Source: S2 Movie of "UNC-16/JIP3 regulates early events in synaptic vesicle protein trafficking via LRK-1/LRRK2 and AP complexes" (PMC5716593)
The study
The authors use live C. elegans to ask how synaptic vesicle proteins are sorted into transport carriers and leave the neuronal cell body, and test the role of UNC-16/JIP3, a scaffolding protein found at the Golgi.

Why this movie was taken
It shows the process of a PLM touch receptor neuron in an L4 unc-16(tb109) mutant (early stop codon at amino acid 423); S1 Movie is the wild-type counterpart. The worm expresses GFP::RAB-3, a synaptic vesicle protein marker (presumably shown green), and Man-II::mCherry, a Golgi enzyme marker (presumably red); overlap would look yellow. Single two-colour panel. L4 worms were anaesthetised in levamisole and filmed on a spinning disc microscope. The caption says 3 frames per second for 3 min at 100X, but the file has only 192 frames, so the real time per frame is unsure. No clock, scale bar or labels are visible in the frames supplied, and the direction of the cell body is not marked.

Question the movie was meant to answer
Where are the two markers in this mutant neuron, do they move, and how do their positions and movements compare?

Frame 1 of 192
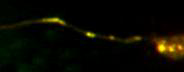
A PLM touch receptor neuron must keep its Golgi in the cell body while sending synaptic vesicle proteins, made and sorted there, down a long microtubule-filled process to distant synapses. Known from other work, kinesin-3 UNC-104 carries synaptic vesicle precursors outward, and UNC-16/JIP3 links cargo to kinesin-1 and dynein and helps keep organelles such as Golgi out of the axon. This unc-16 mutant tests whether RAB-3 carriers still separate from Man-II, a resident Golgi enzyme that should stay behind.

At the outset, separation looks incomplete: the process holds both markers in one long swelling-like stretch, a compact deposit and fainter spots joined by thin, dim segments, and the two signals largely coincide in the brightest of them. The compact deposit leans toward RAB-3, so the proportions may differ between carriers. The broad structure at one end, with bright two-marker bodies in a diffuse haze, is probably the edge of the cell body with its Golgi stacks, though it is cut off. The process therefore probably contains Golgi enzyme that has escaped with RAB-3, either in shared carriers or in separate ones packed too closely to resolve; bleed-through between channels could also add overlap. Only joint movement would favour shared carriers, and one frame cannot show it.

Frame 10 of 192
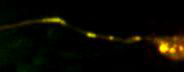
The two-marker deposits in the process are parked over this interval: the long swelling-like stretch, the compact deposit and the two spots nearer the presumed cell body keep their places and spacing, and no carrier visibly leaves or joins them. If the 3-per-second rate applies, this covers about 3 s, and in other work on touch neurons, moving synaptic vesicle carriers travel at about 1 µm/s, so an active one could have covered a few micrometres. These are probably stalled clusters or stationary membrane, not single carriers under steady motor pull. Dim carriers could still pass unseen. Staying put together does not show that RAB-3 and Man-II share a membrane.

In the presumed cell body, the bright bodies creep slightly away from the process, roughly in unison, which suits a small shift of the cell or tissue better than separate transport. Their RAB-3 to Man-II balance varies briefly, within frame-to-frame flicker, so no sorting or budding is evident.

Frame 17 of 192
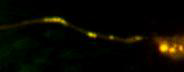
The neuron still shows no net transport of either marker. The long swelling-like stretch, the compact deposit and the two spots keep their order and nearly the same spacing, and the largest bodies in the presumed cell body now hold position too. This strengthens the reading that most of the visible RAB-3 and Man-II in this part of the mutant process sits in stalled or anchored membrane. If motors are engaged, they are producing no sustained run; opposing kinesin and dynein pulls, or crowding, could do this, but the movie cannot tell these apart.

The spot nearest the cell body becomes dimmer and less compact over frames 14 to 15, and the largest body in the cell body loses brightness in the same step. Because both markers fall together and no carrier is seen leaving either one, a slight focus change explains this better than cargo release; bleaching would be gradual. The long stretch becomes about 5% richer in Man-II from frame 16, just after that step, so this small change is not evidence of sorting.

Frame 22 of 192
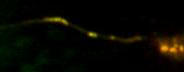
The mutant neuron still keeps its RAB-3 and Man-II membranes parked. The long swelling-like stretch, the compact deposit and the two spots nearer the presumed cell body hold their order and spacing, with no carrier running between them and no marker pulling away from the other. A very small common shift away from the process, shared with the cell-body bodies, fits slight tissue movement rather than motor-driven transport.

The presumed Golgi bodies stay steady until the last frame, when the largest abruptly loses much of its RAB-3 signal and looks relatively richer in Man-II. Its neighbour and the process dim in the same step. Budding or export of RAB-3 should remove cargo locally and send carriers outward, and none appear, so a brief focus or recording change is more likely. Gradual bleaching does not explain so sudden a step. The lasting overlap remains compatible with shared membrane or with separate carriers stalled together.

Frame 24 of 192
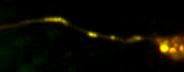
The RAB-3 in the largest presumed Golgi body never left. Its signal returns in a single frame, at the same place and brighter than its neighbours, with no carrier arriving from the process. Refilling by transport or new synthesis would hardly happen in one frame and leave no trace, so this supports the earlier reading that the drop was a brief focus or recording change. The body therefore probably still holds much RAB-3 together with Man-II, and its momentary Man-II-rich look was not sorting.

In the process, the long stretch, the compact deposit and the two spots keep their places. The spot nearest the cell body becomes brighter and more distinct again without moving, so its earlier fading was probably not cargo loss either. The thin process beyond the long stretch shifts toward Man-II, but as a diffuse change without a moving front, while the cell-body haze also swings in marker balance. Colour balance in single frames is thus weak evidence here; position remains the better guide, and it shows both markers stalled.

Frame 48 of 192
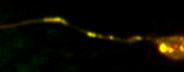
The mutant neuron now moves a small carrier outward, the first clear transport here. A body carrying both signals leaves the spot nearest the presumed cell body after frame 24, pauses a short way out from about 29 to 34, then runs on and reaches the middle spot by 39. That spot brightens by roughly a fifth as the carrier arrives and stays bright through 42; a separate body then emerges on its outer side at 43, the spot dims again, and the body is close to the compact deposit at 48. Cargo has therefore gone in and come out of the middle spot, although the body that leaves need not be the one that arrived. Outward travel suits a kinesin, probably on plus-end-out microtubules, but not a particular one.

This qualifies the earlier view that everything was stalled: the larger deposits still hold position, so mobile and parked membrane coexist. RAB-3 and Man-II keep the same position throughout the run, favouring shared membrane, though faintness and possible bleed-through limit that reading. The largest presumed Golgi body persists, while its neighbour changes shape without a traceable export.

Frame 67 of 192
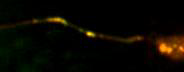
The mutant neuron now moves both markers outward in short, stop-and-go steps. The carrier that left the middle spot reaches the compact deposit at frames 49 to 50, and the deposit brightens by about a tenth and stays brighter. By frame 51 a piece carrying RAB-3 and Man-II separates from the far end of the long stretch, which shortens there; the piece advances until about 57, then parks. The middle spot, which earlier notes counted among the parked membrane, creeps outward with a pause, touches the deposit at 61 and has mostly joined it by 63, leaving a faint body behind. A small body appears beyond the deposit at 62, while the arriving spot is still distinct on the near side, so it is more likely released from the deposit's far side than the same carrier passing through.

Parked membrane can thus restart and shed pieces, probably under kinesin pull, with pauses from crowding or opposing dynein. In the moving pieces the two signals travel together, which strengthens the case for shared carriers, although bleed-through remains possible.

The largest presumed Golgi body abruptly loses about 40% of its RAB-3 signal at the last frame. Its neighbours and the long stretch also shift toward Man-II, so a recording or focus change again explains this better than export.

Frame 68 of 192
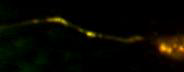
The neuron makes no visible transport step in this single frame. Both presumed Golgi bodies look less Man-II-rich, but because Man-II falls by about a fifth, not because RAB-3 returns: the RAB-3 signal stays low, and the long stretch and the thin process beyond it lose Man-II at the same time. RAB-3 dimmed one frame earlier, so the two markers go through the same drop a frame apart. This suits a focus change falling between exposures taken one after the other, and it supports the reading that the Man-II-rich look at frame 67 was not export. Neither marker probably left those bodies.

The piece shed from the long stretch remains parked, and the small body just beyond the compact deposit has not clearly advanced, which fits pauses between short runs. The faint body on the cell-body side of the deposit, left behind when the middle spot arrived, also stays put.

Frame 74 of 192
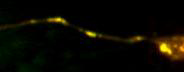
The neuron moves the piece shed earlier from the long stretch one short step farther outward. It holds still until about frame 70, shifts by roughly half its own width by frame 72, then parks again, while the long stretch and compact deposit keep their places, so tissue drift does not explain the step. RAB-3 and Man-II do not visibly part in it, which again favours a shared carrier, though it is faint. A motor that engages briefly and then stalls, or is opposed, would produce this. The small bodies on either side of the compact deposit stay parked.

The largest presumed Golgi body looks richer in RAB-3 from frame 70, dips at frame 73 and brightens at frame 74, without any visible carrier arriving. The long stretch and outer process shift toward Man-II meanwhile, so a uniform channel change is not the whole explanation. Local focus differences or recording flicker remain likelier than cargo exchange between them, because nothing travels from one to the other.

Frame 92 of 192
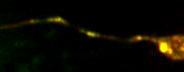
The neuron makes no long transport run, but the compact deposit takes in membrane on one side and gives it up on the other. The faint body on its cell-body side moves against it between frames 76 and 80 and stops being distinct. At frame 84 the deposit's outer end stretches toward the parked body beyond it, and at 85 that body is separate, larger and brighter while the deposit has dimmed by about a tenth: a piece has probably been drawn off the deposit and joined the body. Both markers are in it. A plus-end motor pulling on a tubular or clustered compartment would do this. The shed piece stays parked, with a faint RAB-3-leaning spot now between it and the long stretch.

In the cell body, the largest presumed Golgi body and its neighbour become better separated, the neighbour looking richer in Man-II. At frames 91 to 92 the largest body and the innermost spot brighten as the long stretch and compact deposit dim in one step, so focus shifted toward the cell body. Faint bodies appear in the neck in the same step; they could be carriers leaving the cell body, but membrane coming into focus explains their appearance. Only outward movement would favour export.

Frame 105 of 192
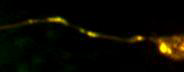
The neuron probably sends membrane out of the cell body: the neck bodies seen at frame 92 now move outward. The one nearer the innermost process spot closes on it and has joined it by frames 97 to 98. Another gathers at the neck, stands out as a compact body at 99, reaches toward the innermost spot at 100 and is gone from the neck by 102, with a weaker one in its place at 103. The innermost spot brightens by about a quarter in Man-II over 98 to 104, while the largest presumed Golgi body stays equally bright, so arrival explains this better than focus. This is the first sequence that favours export over membrane coming into view, although the steps are short and the bodies faint against the glow of the cell body.

Farther out, the faint bump on the cell-body side of the compact deposit blends into it, while the body on the outer side becomes more distinct without advancing. RAB-3 and Man-II do not visibly separate in any of these pieces.

The largest presumed Golgi body tapers toward the neck around frames 99 to 103, then looks smaller at 105. This could be membrane being drawn outward, but no piece is seen detaching from it. The long stretch and shed piece stay parked.

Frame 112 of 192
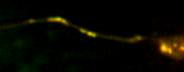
The neuron makes no clear transport run, but membrane around the compact deposit probably continues to rearrange. The body on its outer side lengthens back toward the deposit, and by frames 111 to 112 the gap between them has nearly filled while the body's outer tip barely moves. This suits material drawn out of the deposit and queuing behind a stalled carrier, or the two beginning to merge; nothing is seen crossing. Both markers stay together there.

The spot nearest the cell body dims unevenly, leaving a faint outward tail more noticeable. It could be releasing membrane, including what it seemed to receive earlier, but no piece advances beyond the tail and focus may contribute. The long stretch and shed piece remain parked.

The largest presumed Golgi body keeps its place, then abruptly loses RAB-3 signal at frame 112 as the whole cell body dims. Like the drops at frames 22 and 67, this is probably a recording or focus change, not export.

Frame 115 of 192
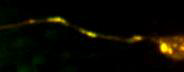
The neuron shows no clear transport step. The largest presumed Golgi body regains its RAB-3 signal in place over frames 113 to 114 and stays bright, with no carrier arriving from the neck or process. This supports the view that its dimming at frame 112 was a recording or focus change, not export. Its neighbour remains relatively richer in Man-II, as at frame 92, so the two bodies may hold different proportions of cargo and resident enzyme, although the brightest signal may be saturated.

The innermost process spot also becomes brighter and more compact without moving, so its dimming by frame 112 is weak evidence that it released membrane. Its marker balance leans toward RAB-3 at frame 114 and back toward Man-II at frame 115, too fast for sorting.

At the compact deposit, the body on the outer side fades into a tapering tail without its tip advancing. It could be merging or drifting out of focus, but it has not left. The long stretch and shed piece stay parked.

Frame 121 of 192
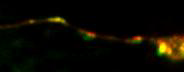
The neuron keeps its larger membranes parked until frame 120, then RAB-3 suddenly appears offset from Man-II in several bodies at once. At frame 121 the RAB-3 signal lies to the same side of the Man-II signal in the compact deposit, the innermost spot and the largest presumed Golgi body, partly outside the line of the process. Sorting or motors following microtubules would not push separate bodies sideways together within one frame. Man-II itself holds its position, so the cell and nearby process probably twitched between exposures taken one after the other for each marker, while the more distant long stretch and shed piece stayed aligned. This apparent parting is therefore not evidence of separate carriers, nor does it rule out bleed-through.

Meanwhile the innermost spot's outward tail gathers into a distinct body at frames 119 to 120, and at 121 its Man-II signal edges farther outward and looks more separate from the spot, so a carrier is probably starting to leave. A faint neck body also becomes clearer, but shows no sustained outward movement.

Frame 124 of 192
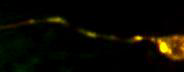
The neuron sends out a carrier while RAB-3 and Man-II come back into register. The body that formed at the outer end of the innermost spot's tail is gone from there by frame 122, and a faint two-marker body lies about three body-widths farther out by 123 and has moved on toward the compact deposit at 124. The link spans a fast, faint step, so it is probable rather than certain, but it is the simplest explanation for the tail emptying as the new body appears. The innermost spot itself keeps its place and looks more compact, as it would after losing its tail. Both markers are in the moving body.

The deposit, the innermost spot and the largest presumed Golgi body all recover their alignment within one frame, at 122, which supports a brief twitch between exposures and argues against sorting at frame 121.

In the cell body, the largest Golgi body shows a clearer extension toward the neck by frame 124, and the neck body brightens without moving outward. Membrane could be drawn toward the process, as suspected around frames 99 to 103, but nothing detaches. The long stretch and compact deposit lose a quarter or more of both markers over 123 to 124 as the innermost spot brightens, so a focus shift toward the cell body may explain part of this.

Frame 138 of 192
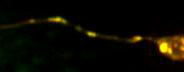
The neuron completes the run begun at the innermost spot. The carrier moves on to frame 126, pauses until 128, then runs to the compact deposit and joins it at 130 to 131. The deposit brightens by nearly a tenth on arrival and loses this again by 133, when the tail beyond it has resolved into a separate body, which takes a small outward step by 138. The order suggests arrival followed by release of membrane from the far side, or cargo passing through; no crossing is visible. RAB-3 and Man-II do not visibly part, though both bodies are faint. The pause and restart suit a motor that lets go and re-engages, or one waiting to change tracks.

The neck body also steps outward by about half its own width or more between frames 126 and 129, then parks and fades, while the largest Golgi body stays put. This supports export from the cell body, probably by a plus-end motor that soon stalls. That Golgi body's extension toward the neck fades without detaching by 138, and the process brightens together at 137 to 138, first in RAB-3 and a frame later in Man-II, probably from focus. The long stretch and shed piece remain parked.

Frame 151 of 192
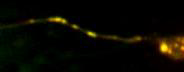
The neuron now moves two carriers outward at once. The body released beyond the compact deposit creeps from frame 142 and advances faster between 149 and 151, closing on the long stretch. A second carrier leaves the innermost spot: its tail gathers into a body at 140 to 141, this moves off at 142, lies well clear of the spot by 143 to 144, holds there briefly and moves on toward the deposit by 151. The deposit, long stretch and shed piece hold position, so tissue drift cannot explain this. RAB-3 and Man-II keep the same position in both movers, again favouring shared carriers. Such halting progress suits weak or opposed plus-end motor pull.

The innermost spot dims in steps after the carrier leaves, partly from lost cargo but also from focus, because the cell body dims with it. Its tail has now emptied outward much as it did at 120 to 122, so the spot seems to feed cargo onward in separate portions. The compact deposit briefly splits in two at 142 and rejoins by 145 without a piece leaving.

The largest Golgi body shrinks and dims in place, most clearly by 151. No carrier leaves it into the neck, so this is probably focus rather than export.

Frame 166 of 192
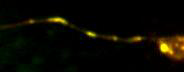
The neuron delivers its mobile outer carrier to the long stretch. The body that was closing on this stretch lingers just short of it through frame 156, runs the remaining gap in 157 to 158 and joins its near end at 159, leaving a faint remnant. The stretch brightens by over a tenth in both markers as this happens, which supports delivery, though not necessarily membrane fusion. Both markers are present up to arrival, again compatible with a shared carrier.

The body outward of the innermost spot stops advancing, so its run ended in another pause. Another carrier then follows it. It leaves the innermost spot at 159 to 160, stands out at the end of the tail at 161 to 162, crosses the gap within about a frame and joins the parked body by 164, which becomes compact and brighter. This is close to where the first carrier of this movie reached the middle spot, so carriers may tend to stop at this place. The brief RAB-3 lean at 163 comes with this fast crossing and does not persist.

The largest Golgi body recovers its brightness in place, supporting a focus change rather than export at 151. The compact deposit and shed piece stay parked.

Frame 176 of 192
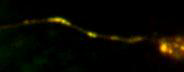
The neuron restarts the shed piece, which had stayed parked beyond the long stretch since frame 74. It holds still through frame 174, then by 176 sits about its own width or more farther outward, dimmer and leaving faint signal behind. The long stretch keeps its outer end in place, so drift does not explain the step. A stalled plus-end motor re-engaging, or opposition easing, would produce it; both markers still appear together in the fainter piece.

The long stretch lengthens at its near end toward the cell body from 169, with a small distinct end by 174 to 176. The faint remnant of the arriving carrier probably joins there, suggesting that delivery at 159 was incomplete; a short backward pull on the stretch is also possible.

The body outward of the innermost spot spreads slightly but stays parked. The largest Golgi body shrinks from 173, then loses RAB-3 signal by 176 as the cell body and innermost spot dim. No carrier enters the neck, so focus or recording again explains this better than export.

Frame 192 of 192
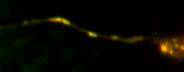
The neuron carries the shed piece a little farther outward by frame 179. The piece then pauses to 181 and drifts slowly back toward the cell body, ending at 192 near its position at 176. The long stretch and compact deposit keep their places, so tissue drift does not explain this small reversal. Dynein pull or elastic recoil after a plus-end motor lets go could produce it. Both markers are present, though the piece is faint and looks less rich in Man-II at the end, when the nearby process does too.

The other process deposits stay parked. The largest Golgi body regains RAB-3 in place by 181, then loses it again by 189 with no piece entering the neck, which again fits focus or recording changes rather than export.

Overall, this mutant process holds RAB-3 and Man-II together in mostly stalled membrane that makes short, halting and mainly outward moves. Their joint movement favours shared carriers and thus incomplete sorting at the Golgi, but bleed-through remains possible, and UNC-16's role needs the wild-type comparison.

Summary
A PLM neuron sorts synaptic vesicle proteins in the cell body, and motors carry them along process microtubules; Golgi enzymes should stay behind. In this unc-16 mutant, RAB-3 and Man-II largely coincide in process membrane from frame 1. The main deposits stay mostly parked, while smaller bodies make short, halting, mainly outward moves. The innermost spot sends out carriers after frames 24, 120, 141 and 159. The first reaches the middle spot by 39; a body leaves that spot at 43 and joins the compact deposit by 50. The long stretch sheds a piece by 51, which parks near 57. The middle spot itself joins the deposit by 63. The second carrier joins the deposit by 131, and another body separates beyond it by 133, then reaches the long stretch at 159. The last carrier catches up with the third, parked one at 164. The shed piece restarts by 176, then drifts slightly back. Weak or opposed motor pull, or crowding, could produce this. Neck bodies step outward around 97 to 102 and 126 to 129, which suggests export, but no piece visibly detaches from the largest presumed Golgi body. Its abrupt RAB-3 losses and recoveries occur in place, with Man-II often following a frame later, probably from focus changes between exposures. Frame times are uncertain.

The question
The movie answers partly. Both markers occupy the presumed Golgi bodies and process deposits, with strong but unequal overlap. Most bright membrane is stationary; smaller two-marker bodies move mainly outward, and the markers keep the same position through every run that could be followed (frames 24 to 62, 122 to 164 and 174 to 179). The apparent separation at 121 corrects by 122 and is probably a twitch between exposures. Joint movement favours shared carriers and incomplete sorting. In the wild-type companion movie, RAB-3 spots in the process carry less Man-II signal relative to RAB-3 (about 0.7, against 1.1 here), so bleed-through alone is unlikely to explain the overlap, provided the two movies are displayed alike. Man-II is not wholly absent from that process either: large Man-II-rich bodies and a tubule enter it, but repeatedly return to the cell body, whereas no body is seen returning to it here. In other work, wild-type PLM carriers largely exclude Golgi enzymes (PMC11081264). One animal of each kind, faint movers, limited resolution and unknown speeds prevent proof.

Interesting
The innermost spot releases cargo in portions, and three of its four carriers stop at about the same place, where the middle spot lay at the start. In other C. elegans neurons, RAB-3 carriers pause at microtubule ends (PMC7873188), so a microtubule end may lie there. Confidence is good for the repeated stop, low for the cause; labelling microtubule ends together with RAB-3 would test it.

The compact deposit may act as a way station: bodies join its cell-body side, and others appear beyond it (frames 61 to 64, 84 to 85 and 130 to 133). At 62 the outer body appears before the arriving spot has merged, which favours release of different material over passage. Photoconverting RAB-3 in arriving bodies would show which cargo leaves.

The long stretch may be an elongated membrane compartment that divides under motor pull, since a piece leaves its outer end by 51 and its near end receives cargo at 159. I am fairly sure of both events, unsure of continuity. Bleaching half the stretch and following recovery would test this.

The shed piece reverses slowly between frames 181 and 192 while its neighbours hold position. Dynein engagement or elastic recoil could explain this; confidence is good in the movement, low in the cause. Faster imaging with reduced dynein or kinesin activity would help separate them.

